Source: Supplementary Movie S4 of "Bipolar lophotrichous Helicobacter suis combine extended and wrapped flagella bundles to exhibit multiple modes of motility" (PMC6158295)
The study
The authors film live, unlabelled H. suis (strain HS5), a stomach bacterium of pigs and humans with a tightly coiled body and a tuft of 4–10 sheathed flagella at each end. They track single cells in broth and in pig gastric mucin, and model the swimming numerically.

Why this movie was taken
It is one of the high-magnification recordings used to look at the flagellar bundles and the cell body at the same time as the cell swims. The medium is Brucella broth (BB10) adjusted to pH 5 with HCl. Phase contrast, 100X oil lens, room temperature, single panel, no fluorescent marker; each tuft forms a bundle thick enough to be seen without a label, though it is not visible in every cell or frame. Cells can drift out of focus. Recorded at 100 frames per second (10 ms per frame), displayed at 30 frames per second; no running clock. Scale bar 5 µm.

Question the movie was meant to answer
How are the flagellar bundles at the two ends positioned relative to the body during swimming, does this change over time, and how does the cell move meanwhile?

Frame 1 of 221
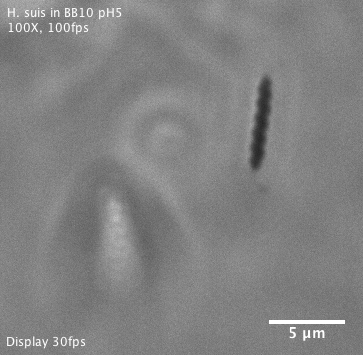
The subject is a single *H. suis* cell, a stiff, tightly coiled rod about 6 µm long, in sharp focus; its regularly scalloped edges are the turns of the body helix. Each pole carries a tuft of sheathed flagella, which rotary motors in the envelope turn using ion flow across the inner membrane. When a tuft's filaments turn together they wrap into one helical bundle, and because no net torque acts on a freely swimming cell, the body must counter-rotate. In other bipolar spiral bacteria, a bundle can either trail behind its pole or fold back around the body, and a switch in motor rotation can flip it between these states, often as the cell reverses. The movie tests whether the two tufts here take up such opposite arrangements, and whether they swap when swimming direction changes.

At this moment the cell is isolated and straight. A faint grey smudge lies just beyond one pole, the lower one, and is probably part of an extended bundle; nothing comparable shows at the other pole, where the tuft could be folded along the body or simply out of focus. One frame cannot give swimming direction or rotation. The blurred bright shape nearby is probably another cell well out of the focal plane.

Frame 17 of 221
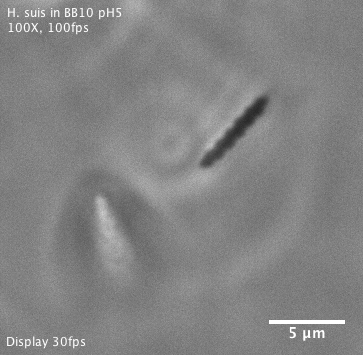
The cell begins with both tufts opposing each other, then reverses when the lower one drops out. For about the first 100 ms the body creeps only 0.6-0.7 µm toward its upper pole and shows almost no net roll about its long axis. The lower bundle shows faintly beyond its pole, and from about 40 to 90 ms a second trace appears beyond the upper pole as well, so both tufts are probably extended and pushing inward. In *H. suis*, cells with both bundles extended are known to swim poorly, apparently because two pushers cancel (PMC10058440).

At about 100 ms the balance breaks. The body starts rolling at roughly 30 Hz and travels about 2 µm lower pole first in 60 ms, near 34 µm/s. The upper bundle stays out behind it while the lower bundle is no longer seen. The lower tuft has probably folded back around the leading end, but the neighbour's halo crosses that pole and no wrapped filaments are resolved.

The straight body also turns by about 55° within 130 ms. Fast swings back and forth ride on this turn, so it mixes wobble with a real reorientation.

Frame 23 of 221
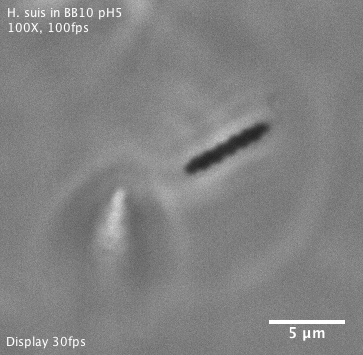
The cell keeps swimming lower pole first, and the upper tuft most likely remains extended behind it as the pusher. The body advances about 1.1 µm in 60 ms, roughly 18 µm/s, and the faint bundle signal stays just beyond the trailing pole, so there is no new reversal. The turns of the body helix shift steadily along the cell, which shows it rolling at about 30 Hz, as expected if it counter-rotates against the bundle.

The repeated swinging is wobble, now around an axis that differs clearly from the one the cell started with, so the reversal also reoriented it. The body axis tilts by about 20°, swings back by about 40 ms later and tilts again, while the bundle lies off-axis and shifts to the opposite side. The bundle thus seems to meet the body at an angle, probably at a flexible flagellar hook, so that its sideways thrust makes both precess around the swimming path. This suggests a wobble near 25 Hz, although 100 frames per second could alias a faster rotation.

No flagella are resolved around the leading pole. A tuft wrapped against the body there would fit the reversal, but remains inferred.

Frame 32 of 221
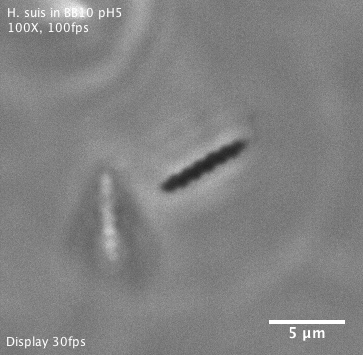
The cell keeps running lower pole first, most likely pushed by the same extended upper bundle. The body advances about 1.9 µm in 90 ms, roughly 21 µm/s, so speed and direction hold and there is no sign of another reversal.

This interval shows how bundle and body move together. When the body axis steepens by about 17°, the small dark trace of the bundle lies to one side of the trailing pole; when the axis flattens, the trace lies to the other side, and the pair alternates again by the end. Body and bundle thus form a bent unit that probably precesses as the motors turn the bundle and the body counter-rotates. The steep postures recur after roughly 50 ms, near 20 Hz, in line with the earlier estimate and its aliasing caveat.

The bright neighbour now shows regular helical turns and also rocks, confirming it is another spiral cell. The focused cell's leading tuft remains unresolved.

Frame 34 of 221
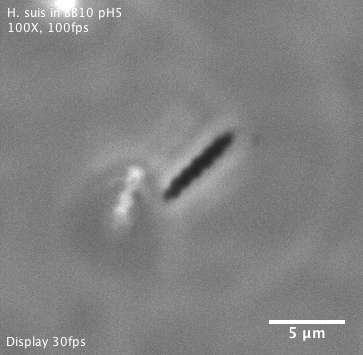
The cell stays in the same run, lower pole first, with the upper bundle trailing, and passes through one half-swing of its wobble. The body holds its orientation for the first 10 ms, then its axis steepens by about 14° in the next 10 ms. At the same time the small dark trace of the bundle crosses to the other side of the trailing pole, repeating the coupling seen before. The two poles move sideways in opposite directions, the trailing one farther (about 0.9 versus 0.6 µm), as expected if off-axis thrust acts at the rear. The body advances only about 0.3 µm, too little to tell a speed change from wobble.

The neighbour swings sharply too and looks much shorter, so its axis has probably tipped out of the focal plane. Faint lines flare back from its upper pole. They could be a folded-back tuft, but diffraction around this defocused cell could look similar. The focused cell's leading tuft remains unseen.

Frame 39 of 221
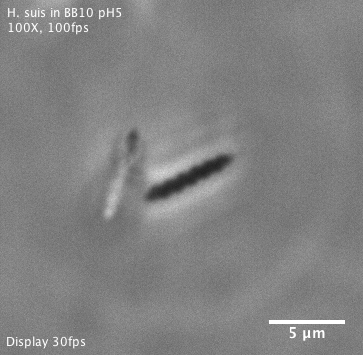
The focused cell keeps running lower pole first, advancing about 1 µm in 50 ms (roughly 19 µm/s), so its upper bundle is most likely still the trailing pusher. The body flattens by about 17° over 20 ms, swings steep again within 10 ms, then flattens once more. The faint bundle trace, where visible, shifts sides with these swings. Flat postures now recur after 30 ms, near 33 Hz, so the earlier 20-25 Hz estimates are only rough, as sampling is sparse.

The neighbour also drifts about 1 µm toward its upper pole while its apparent length rises and falls, as expected for a body precessing through the focal depth. As its upper pole comes nearer to focus and turns dark, lines flank the body just behind it. A tuft folded around the leading pole could look like this, but the lines sit where the tilted body crosses out of focus, so diffraction is at least as likely. The focused cell's leading tuft remains unresolved.

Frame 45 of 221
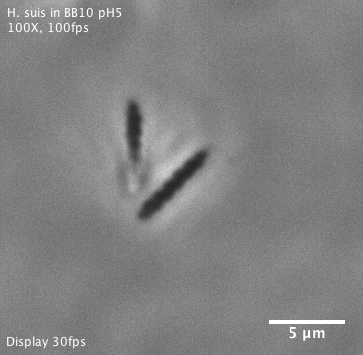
The focused cell keeps swimming lower pole first, advancing about 1.1 µm in 60 ms (roughly 18 µm/s), and its wobble completes a clean cycle. The body axis steepens by nearly 20°, flattens and steepens again, with steep postures 40 ms apart, supporting a rate near 25 Hz. The faint bundle trace appears on one side of the trailing pole, then the other, then the first again in step with this cycle, as expected for an off-axis pusher. Its leading tuft remains unseen.

The neighbour advances about 2 µm, upper pole first, while more of its body comes into focus. Its posture alternates almost every frame, so its wobble is too fast to measure at this frame rate. Paired lobes flank its body, but they now lie beside the rear half, having moved back with the boundary between sharp and blurred. They are therefore more likely a defocus pattern than a folded tuft.

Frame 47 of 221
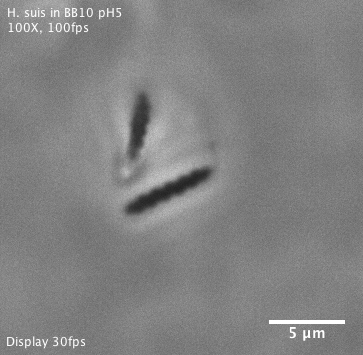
The focused cell keeps swimming lower pole first, and its trailing bundle goes through another off-axis swing. The body axis flattens by about 16° in the first 10 ms and only a few degrees more in the next, so it is probably nearing one extreme of the wobble. Meanwhile the small dark bundle trace moves from nearly in line with the trailing pole to well off to one side, more than 1 µm from it. That fits a bundle circling at an angle to the body. The body advances about 0.5 µm in 20 ms, but at this interval wobble could account for any apparent gain in speed. Its leading tuft remains unseen.

The neighbour tips steeply through the focal depth, shortening to about 3 µm and then lengthening to over 4 µm 10 ms later. Its paired lobes now join into an arc around the bright, defocused rear end. A folded bundle circling the body could look like this when tilted, but so would a defocus ring, which is likelier.

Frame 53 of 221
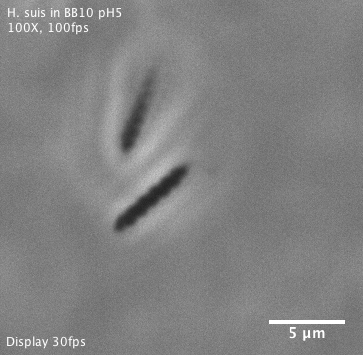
The focused cell keeps swimming lower pole first, advancing about 1.2 µm in 60 ms (roughly 20 µm/s), while its trailing bundle drives one and a half more wobble swings. The body axis steepens by about 13°, flattens back by 40 ms and is steep again at 60 ms, so postures repeat about every 40 ms, in line with 25 Hz. In one steep posture, the bundle briefly shows as a thin line running obliquely from the trailing pole. This strengthens the view that the dark trace is attached flagella meeting the body at an angle. The leading tuft remains unseen.

The neighbour continues upper pole first and passes through the focal plane: its rear sharpens as its front fades. It alternates between long and short every frame, so its true wobble rate is unresolved. The arc around its rear appears only when that end is defocused and vanishes when the rear is sharp, so it was more likely diffraction than a folded tuft. The broad flanking halos do not settle where its leading tuft lies.

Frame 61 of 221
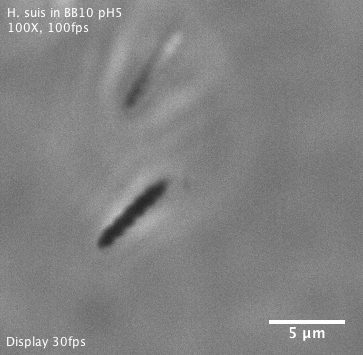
The focused cell stays in the same run, lower pole first, most likely pushed by its trailing upper bundle. It advances about 1.7 µm in 80 ms (roughly 21 µm/s), with no reversal. Its axis flattens by about 10° and steepens again twice, with steep postures 30-40 ms apart, near 25-30 Hz. In the steep postures, the dark bundle trace sits to one side, about 1.3 µm beyond the pole; in the flat ones it lies closer to the pole. This again fits an angled, circling bundle. No leading tuft is resolved.

The neighbour swims on upper pole first and out of focus: its front turns bright, then its rear fades. Its rear edge shifts nearly 3 µm, though fading may exaggerate this speed. Its leaning posture now recurs about every 40 ms, so its wobble may be slower than I inferred, unless aliased. The flanking halos spread as focus is lost, favouring diffraction over a folded tuft.

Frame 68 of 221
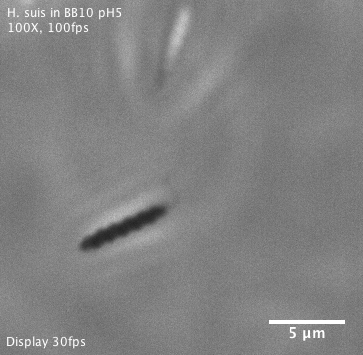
The focused cell still moves lower pole first with the extended upper bundle behind it, but its motion becomes faster in rotation and poorer in progress, as if the bundle is turning without pushing well. The body axis flattens by about 14° in the first 10 ms, is steep again by 30-40 ms, then swings by 17-25° every 10 ms. Postures then recur every 20 ms, so the wobble is close to 50 Hz or faster. The body's roll, near 30 Hz until now, also quickens to at least 40 Hz over the last few frames, so the change is probably a real rise in rotation rather than a sampling effect. Yet the cell advances only about 1.0 µm in 70 ms (roughly 15 µm/s). Faster rotation with less thrust suggests that the bundle is losing its regular extended shape or its angle to the body, although the frames do not show which.

The faint bundle trace still switches sides with the swings, which supports an angled pusher. The leading tuft remains unresolved.

The neighbour leaves focus upper pole first and again alternates nearly every frame, undercutting my suggestion of a slower wobble.

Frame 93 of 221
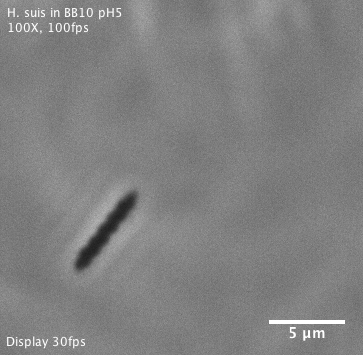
The cell leaves its one-bundle mode: the upper bundle disappears and directed swimming collapses to a creep. It advances about 0.6 µm lower pole first in 40 ms, then slips back about 0.4 µm while its axis steepens by some 17-20°. For the next 170 ms it creeps lower pole first at only about 5 µm/s.

The wobble really stops. In every frame of the creep the axis changes by just a few degrees, and no bundle shows beyond either pole although the body is sharp and at full length. The motors have not stopped, because the body still rolls, now in the opposite sense and at only about 9-12 Hz. The simplest reading is that the upper tuft reversed its rotation and folded over the body to join an already folded lower tuft. *H. suis* with both bundles wrapped is known to swim much more slowly, perhaps because the two pull in opposite directions (PMC10058440). The wrapped filaments themselves are not resolved, so this rests on the lost trace, the reversed roll and the vanished off-axis swing.

The neighbour keeps swimming out of the field, so the slowdown is probably this cell's own motor behaviour rather than a change in the broth.

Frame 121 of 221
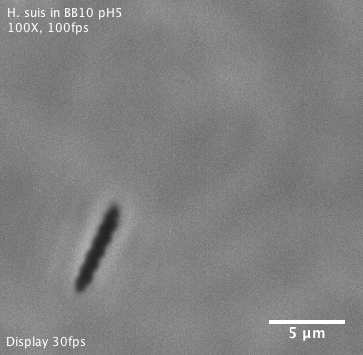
The cell creeps on with no bundle showing, then switches its motors and begins to reverse. For 140-170 ms the body moves lower pole first at about 13 µm/s, still rolling in its new sense at about 13 Hz, with the axis nearly steady and both poles bare. Both tufts are therefore probably still folded, with one now pulling harder than the other.

Progress then stops. Over the next 70 ms the roll changes sense and slows to about 5 Hz, the first sign that motor torque has switched. The lower pole dips out of focus at the same time. Diffuse dark strands flank it and the body looks about 1 µm shorter, and both effects vanish when the pole sharpens again. The strands are thus more likely a defocus pattern than flagella, and the slow retreat of about 0.3 µm seen here could be partly apparent.

In the last 20 ms, with the body sharp and full length again, it moves about 0.5 µm toward its upper pole. This is probably the true onset of reversal, but no bundle is yet visible at either pole.

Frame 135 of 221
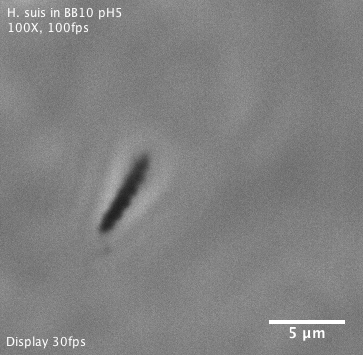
The cell has reversed and swims steadily upper pole first, but the bundle that trails from its lower pole is probably not what drives it. The body jumps about 1.3 µm in the first 30 ms while its axis kicks over by some 15° and back, then settles at about 25 µm/s, nearly 4 µm in all. A bent, oblique strand appears beyond the lower pole during this kick, so the lower tuft has unfolded and now trails.

The strand then holds the same place and shape beside the pole from frame to frame, with its nearest dark bend about 1.3 µm away. The body meanwhile shows no measurable roll and no wobble. A working bundle should circle and make the body counter-rotate, so this one looks inactive, unless everything turned exactly once per frame. By elimination, the thrust probably comes from the upper tuft, folded around the leading end and pulling. In *H. suis* a wrapped bundle is thought to add propulsion (PMC10058440).

A broad halo spreads around that leading half, but the pole is also blurring, so no wrapped filaments are resolved.

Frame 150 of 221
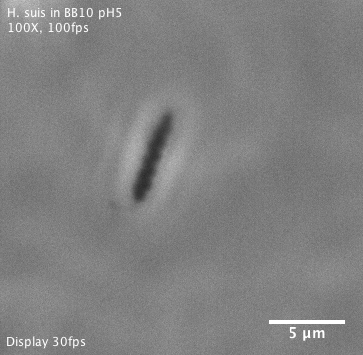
The cell keeps swimming upper pole first, and partway through this interval its lower bundle starts to work. For the first 30-40 ms the trailing strand still sits fixed beside the pole and the body neither rolls nor wobbles, while the cell moves at about 25 µm/s. The strand then begins to shift around the pole, and the body starts to roll at about 10-20 Hz. Relative to the body this roll is opposite to that of the first run, as expected when the pusher sits at the other end.

Wobble returns with it. From about 100 ms the axis swings by 5-15°, and the bundle trace moves from one side of the trailing pole to the other, about 1.5 µm away at the end. An extended bundle that is still gives a steady body, and one that turns makes it wobble, so the off-axis drive does come from the circling bundle. Speed does not rise as the bundle starts; it falls to about 18 µm/s, perhaps because sideways motion takes some of the thrust.

Bright bands flare beside the leading half, then even out as the pole sharpens. That favours defocus, so a folded upper tuft remains inferred.

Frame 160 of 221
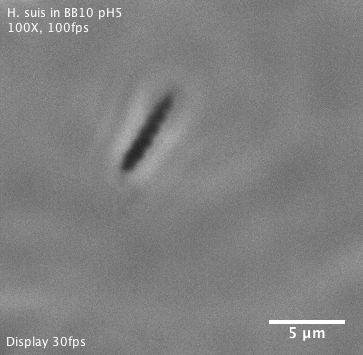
The cell keeps swimming upper pole first with the lower bundle as the trailing pusher, and rotation speeds up as that bundle gets going. The body advances about 1.4-1.6 µm in 100 ms (roughly 15 µm/s), slightly slower than before, though wobble and tilt blur that difference. Its axis stays steep for 30 ms, flattens by about 10°, steepens again within 30 ms of the last steep posture, then alternates faster still. The body's roll rises from 10-20 Hz to about 35 Hz over the same time, so wobble and roll quicken together.

In the steep postures the bundle trace lies to one side of the trailing pole; as the body flattens, it passes in line with the pole or to the other side. In the first flattening, the trailing pole swings about twice as far as the leading one. In the first run the upper, then trailing, pole swung farther, so the off-axis drive apparently changes ends with the pusher.

The bands beside the leading half spread when that pole blurs and narrow when it sharpens, again favouring defocus over a resolved folded tuft.

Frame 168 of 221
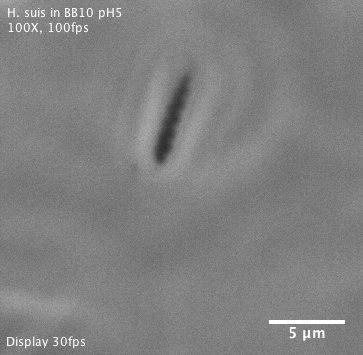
The cell keeps swimming upper pole first, with the lower bundle as the trailing pusher, advancing about 1.5-1.9 µm in 80 ms (roughly 20 µm/s), and its wobble is now almost too fast to follow. The body axis steepens by about 13° in the first 10 ms, then swings back and forth by 5-20° nearly every 10 ms. The bundle trace changes sides with these swings, so body and bundle still move as one bent unit. Three or more cycles in 70 ms suggest about 41-43 Hz, and the body's roll gives a similar figure near 41 Hz, though 57-59 Hz would look the same for both. Either way, this is faster than in most of the first run. Since the bundle first lay still and then turned ever faster, its motors have probably been building up speed since the reversal.

In the widest swings the trailing pole shifts about 1.3-1.6 µm sideways and the leading pole less than 1 µm, supporting off-axis drive from the rear. The leading half thins and blurs, and the folded upper tuft remains inferred.

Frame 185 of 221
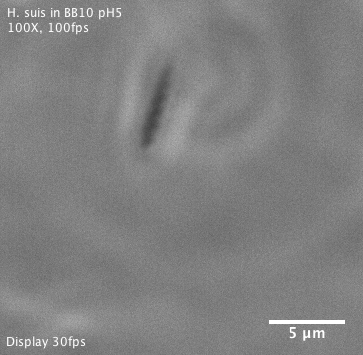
The cell nearly loses forward progress while its wobble widens, so its flagellar motors are probably still turning but giving little net thrust in the focal plane. The body advances only about 0.5 µm, upper pole first, in the whole 170 ms, and no reversal is established.

Unlike the earlier stall, where the axis held steady, the body now swings by 15-20° nearly every 10 ms, tipping past its former line and back. The steady fast roll of the run also breaks off: while the turns can still be read, they jitter back and forth with almost no net rotation. In the return swing both poles sweep more than 1 µm in opposite directions. The pattern suggests competing or switching bundles more than one loosened pusher, but this is a guess.

The lower bundle still shows at moments as a short strand or dot, then fades as the whole body blurs. Swimming or tilting in depth could therefore explain some of the slowdown, and the bright bands flanking the body favour defocus over resolved flagella.

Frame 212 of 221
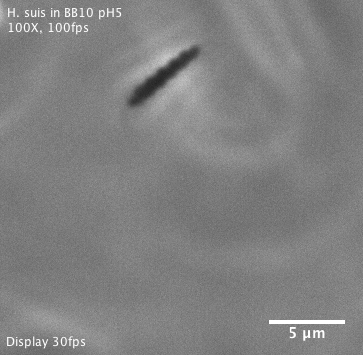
The cell stays almost in place with a bundle now showing at each end, so its tufts are probably both extended and pushing against each other. It gains about 1 µm upper pole first in the first 100 ms, then only about 0.7 µm in the remaining 170 ms, with a similar amount sideways.

As the body comes back into focus, a small dark trace appears beyond the upper pole, about 1-1.7 µm away, and recurs over more than 100 ms. It lies to one side when the body is flat and in line or on the other side when it is steep, as the bundle did in the first run, so it is probably that tuft, unfolded and circling. A fainter smudge also shows beyond the lower pole, sometimes in the same moments. The body wobbles by 10-20° every few frames but shows almost no net roll, as at the start of the movie, when both tufts also seemed extended. Opposed torques from two such pushers would explain both the lost progress and the lost roll.

The average axis turns by roughly 15° during this time. The body is mostly sharp and near full length, so swimming in depth cannot explain the stall.

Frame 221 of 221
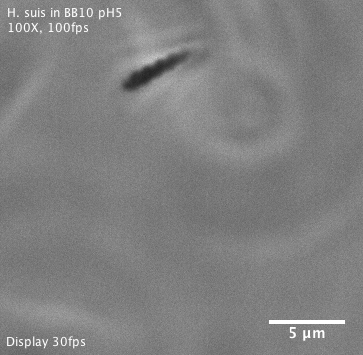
The cell still makes little headway while strong wobble continues, so its motors are probably turning without effective forward thrust. The body axis steepens by about 20° in the first 10 ms, is back by 30 ms, steepens by about 10° again and ends about 10° flatter than it began. The lower pole shifts about 1 µm, largely sideways, and no sustained run appears. Two extended tufts pushing against each other remain the likeliest explanation, but the upper end now dips repeatedly out of focus and back, so precession or swimming in depth also contributes.

Bright and dark strands fork beside the upper pole when it blurs. They largely disappear when the pole sharpens and full body length returns, and the lower pole gave the same picture when it dipped out of focus before the reversal. A defocused pole is therefore likelier than flagella, and it hides the small bundle trace seen there before.

The movie thus ends in a stall without another reversal. An extended bundle trails in both runs, but in the second it trails before it turns, so its position alone does not show which tuft drives the cell. The wrapped filaments are never resolved.

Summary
*H. suis* swims by turning flagellar tufts at both poles, and the rigid, coiled body should counter-rotate to balance them. The focused cell first creeps upper pole first with faint bundles at both poles and almost no body roll (0-0.1 s). Then only the upper bundle shows, and the cell runs lower pole first at about 18-21 µm/s, rolling near 30 Hz and wobbling near 26 Hz. At about 0.7 s the upper bundle vanishes, the wobble stops, the roll reverses to about 10 Hz, and the cell creeps at 5-13 µm/s with bare poles. It reverses at about 1.2 s as the lower tuft unfolds. It swims upper pole first at about 25 µm/s while that bundle and the body do not rotate; from about 1.4 s the bundle turns, roll and wobble return, and speed is 15-20 µm/s. From about 1.7 s the cell stalls, wobbling, with traces at both poles by 1.9-2.1 s.

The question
The movie answers largely, by showing which bundles are extended. The cell probably passes from both extended, to trailing extended with leading folded, to both folded, then to the mirror-image arrangement, and back to both extended. It makes clear progress only with one bundle extended behind it; the other states stall or creep, as known for *H. suis* (PMC10058440). A turning extended bundle lies at an angle and makes the straight body wobble; a still one does not. The trailing bundle need not be the driver: early in the second run it appears inactive, so the folded leading tuft probably pulls. Wrapped filaments are never resolved; folding is inferred from lost traces, roll and motion, and the bands beside the body follow focus.

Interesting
1. Reversals also reorient the cell. Its average axis turns about 40° during the first reversal and about 30° between the first run and the second, with smaller turns in the late stall. Switching could thus help cells explore. I am fairly sure of the turns, less of their cause; three-dimensional tracking of many reversals, compared with a non-chemotactic mutant, would test it.

2. Stalls take two forms: steady posture with bare poles and slow roll (frames 76-111), and wide wobble with traces at both poles and no net roll (1-10, about 190-213). The first fits two folded tufts pulling apart, the second two extended tufts pushing together. I am fairly sure the states differ, less sure of the folded tufts; labelled filaments filmed at 500-1000 frames per second would show them.

3. The lower bundle trails for over 0.1 s before it rotates, while the cell already swims. The two tufts' motors may therefore start and stop independently, and a folded tuft may drive swimming alone. I am sure the bundle and body look still, though rotation at exactly the frame rate would look the same; faster imaging would settle this.

